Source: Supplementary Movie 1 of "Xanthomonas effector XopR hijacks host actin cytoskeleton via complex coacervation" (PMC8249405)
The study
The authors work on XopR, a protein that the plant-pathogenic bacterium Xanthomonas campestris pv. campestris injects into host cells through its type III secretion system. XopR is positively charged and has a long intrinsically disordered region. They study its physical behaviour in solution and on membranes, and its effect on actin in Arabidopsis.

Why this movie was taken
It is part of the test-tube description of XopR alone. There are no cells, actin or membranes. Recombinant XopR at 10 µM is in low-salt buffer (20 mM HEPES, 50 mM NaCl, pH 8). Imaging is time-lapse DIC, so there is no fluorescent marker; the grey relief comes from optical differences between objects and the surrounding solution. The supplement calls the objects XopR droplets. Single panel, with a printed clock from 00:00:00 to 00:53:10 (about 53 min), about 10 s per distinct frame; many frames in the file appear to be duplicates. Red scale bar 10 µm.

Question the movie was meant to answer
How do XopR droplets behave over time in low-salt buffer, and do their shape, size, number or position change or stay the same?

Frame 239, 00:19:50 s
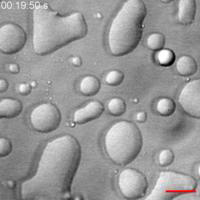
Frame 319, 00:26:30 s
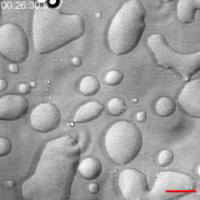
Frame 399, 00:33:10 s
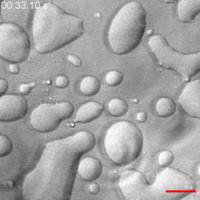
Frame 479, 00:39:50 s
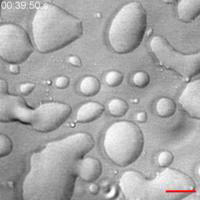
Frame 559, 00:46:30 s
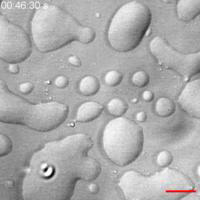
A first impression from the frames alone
An edge-to-edge pair resists fusion for about 12 minutes, then joins while other droplets arrive close by. Seen: the droplet lands beside the body at 24:20, sits against it at 25:40 and remains separate at 36:20. They are broadly bridged by 39:20. At 38:00 a small high-relief droplet lies on the gap, and the opposite flank of the body has just bulged outward. The notes call this fusion unaided because the gap closed earlier, but the small droplet and the bulge leave two triggers open: a tiny bridging droplet, or added volume pushing the body's edge across the gap. Established: coalescence requires the intervening film to drain and rupture, and charge repulsion can delay it. Inference: XopR's positive charge at low salt might supply such a barrier, but pinned edges separated by an unresolved gap would look the same.

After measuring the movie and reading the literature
Two touching-looking protein droplets fuse after twelve minutes
One protein droplet that settled beside a larger one stayed visibly separate for about 12 minutes and then joined it by a thin bridge that probably formed before two suspected triggers arrived, but the movie cannot show whether a hidden gap closed or a touching surface finally gave way.

The decisive tests could not be run. DIC does not resolve the space between the two droplets, and the study offers no salt series for fusion, passivated glass or interference imaging. So the delay is shown; its cause is not.

XopR droplets here rain onto glass, flatten and stick. One settled against a large lower-left body at 24:20-24:30 and stayed visibly distinct for 12-13 minutes. A light bridge first crosses the dark band at 36:30, with contrast 34 against 10 ± 6 in the 49 preceding frames, none of which exceeds 3 SD. The contrast dips at 36:50-37:00 while a large unfocused droplet passes, and the bridge is unmistakable by 37:30. The small droplet sits on the gap at 37:40-38:00 and the opposite flank gains a droplet at 37:50. Both are too late on either onset. Other droplets crossing at 37:00-37:20 are excluded only if the 36:30 bridge is accepted.

The body's flank crept 0.6-0.8 µm towards the droplet between 29:40 and 35:40, while a glass speck moved at most 0.12 px. A droplet joined the body's tip at about 30:45, but slower creep had already begun, so that event at most accelerated it. Extrapolation suggests that a gap of about 0.2 µm closed before fusion. This is inference, and it also allows a few minutes of real contact.

Counts cut both ways. Four of four droplets examined that landed overlapping another bridged within about 10-90 s, so no barrier of many minutes acted there. But of four close pairs in which a neighbour gained volume, only two fused: this one and one at upper right. At lower right an apex met a small droplet and nothing happened for 20 min; at left a new tip approached the triangle without fusion for 16 min. Either these pairs keep unresolved gaps between pinned edges, or real contacts resist fusion. I favour closing of a hidden gap at about 50% and a contact barrier at about 35%.

The paper states that droplets coalesce in this movie; in the passages, Fig. 2 and the supplements read, no delay is discussed. Supplementary Fig. 3 was unavailable. The two other movies cannot test it. Wetting and pinning of condensates on glass, and their effect on fusion kinetics, are known (PMC10586374); charge as a possible stabiliser is known too (PMC11053090).

What remains is a single delayed fusion in one pair, with two proposed triggers ruled out by timing.

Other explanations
1. Charge or slow film-drainage barrier at real contact, about 35%. For: 2 of 2 other apparently touching pairs stay unfused for 15-20 min, and the focal edge may have met the droplet minutes before fusion. Against: 4 of 4 overlapping landings fuse within 90 s. Unresolved gaps would explain the unfused pairs equally well. Fig. 2f,i shows adhesion and interfacial energy highest at 50 mM NaCl, measured between mica surfaces; it is not a fusion test.
2. Trigger by a passing droplet, about 7%. For: if only the conservative onset (by 37:30) is accepted, passages over the pair at 445-449 fall inside the window. Against: the bridge at 439-441 precedes them; the small droplet on the gap at 37:40-38:00 is too late on either onset and is not seen to be consumed.
3. Flank bulge at 37:50, under 3%: later than both onsets.
4. The 439 bridge is an optical effect of a faint ring, about 5%; contrast does dip at 443-445. This would shift the onset, not remove the fusion.

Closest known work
Nearest: PMC10586374 (opened by keyword): condensates wet common glass surfaces, Laf1-AK-Laf1 droplets keep spreading on bare glass beyond 10 min, and pinning affects fusion kinetics of sessile droplets. Same: wetting and pinning on glass. What is left as new: only one XopR example of a 12-13 min delay with its order of events.
PMC11053090 (opened by keyword): condensates carry zeta potentials and higher potential 'could' stabilise against fusion. Same: charge-barrier idea. Differs: not XopR; no single-pair delay in the passages read.
PMC11788481 and PMC12548355 (abstracts only): simulated arrest of coalescence; theory of charge-limited coarsening.

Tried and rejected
Gap width at the contact row: not measurable, as body shading and the droplet's dark fringe overlap.
Speck near the left lens as drift reference: failed after a droplet landed there; replaced.
Claim that the edge advance starts with the tip fusion: withdrawn, since slower advance precedes it.
Volume gain as a sufficient trigger: came out 2 of 4, so withdrawn.
Small droplet on the gap and flank bulge as triggers: too late.
Ellipse and small droplet: merge at about 569-591, but they start clearly apart, so not counted as a contact delay.

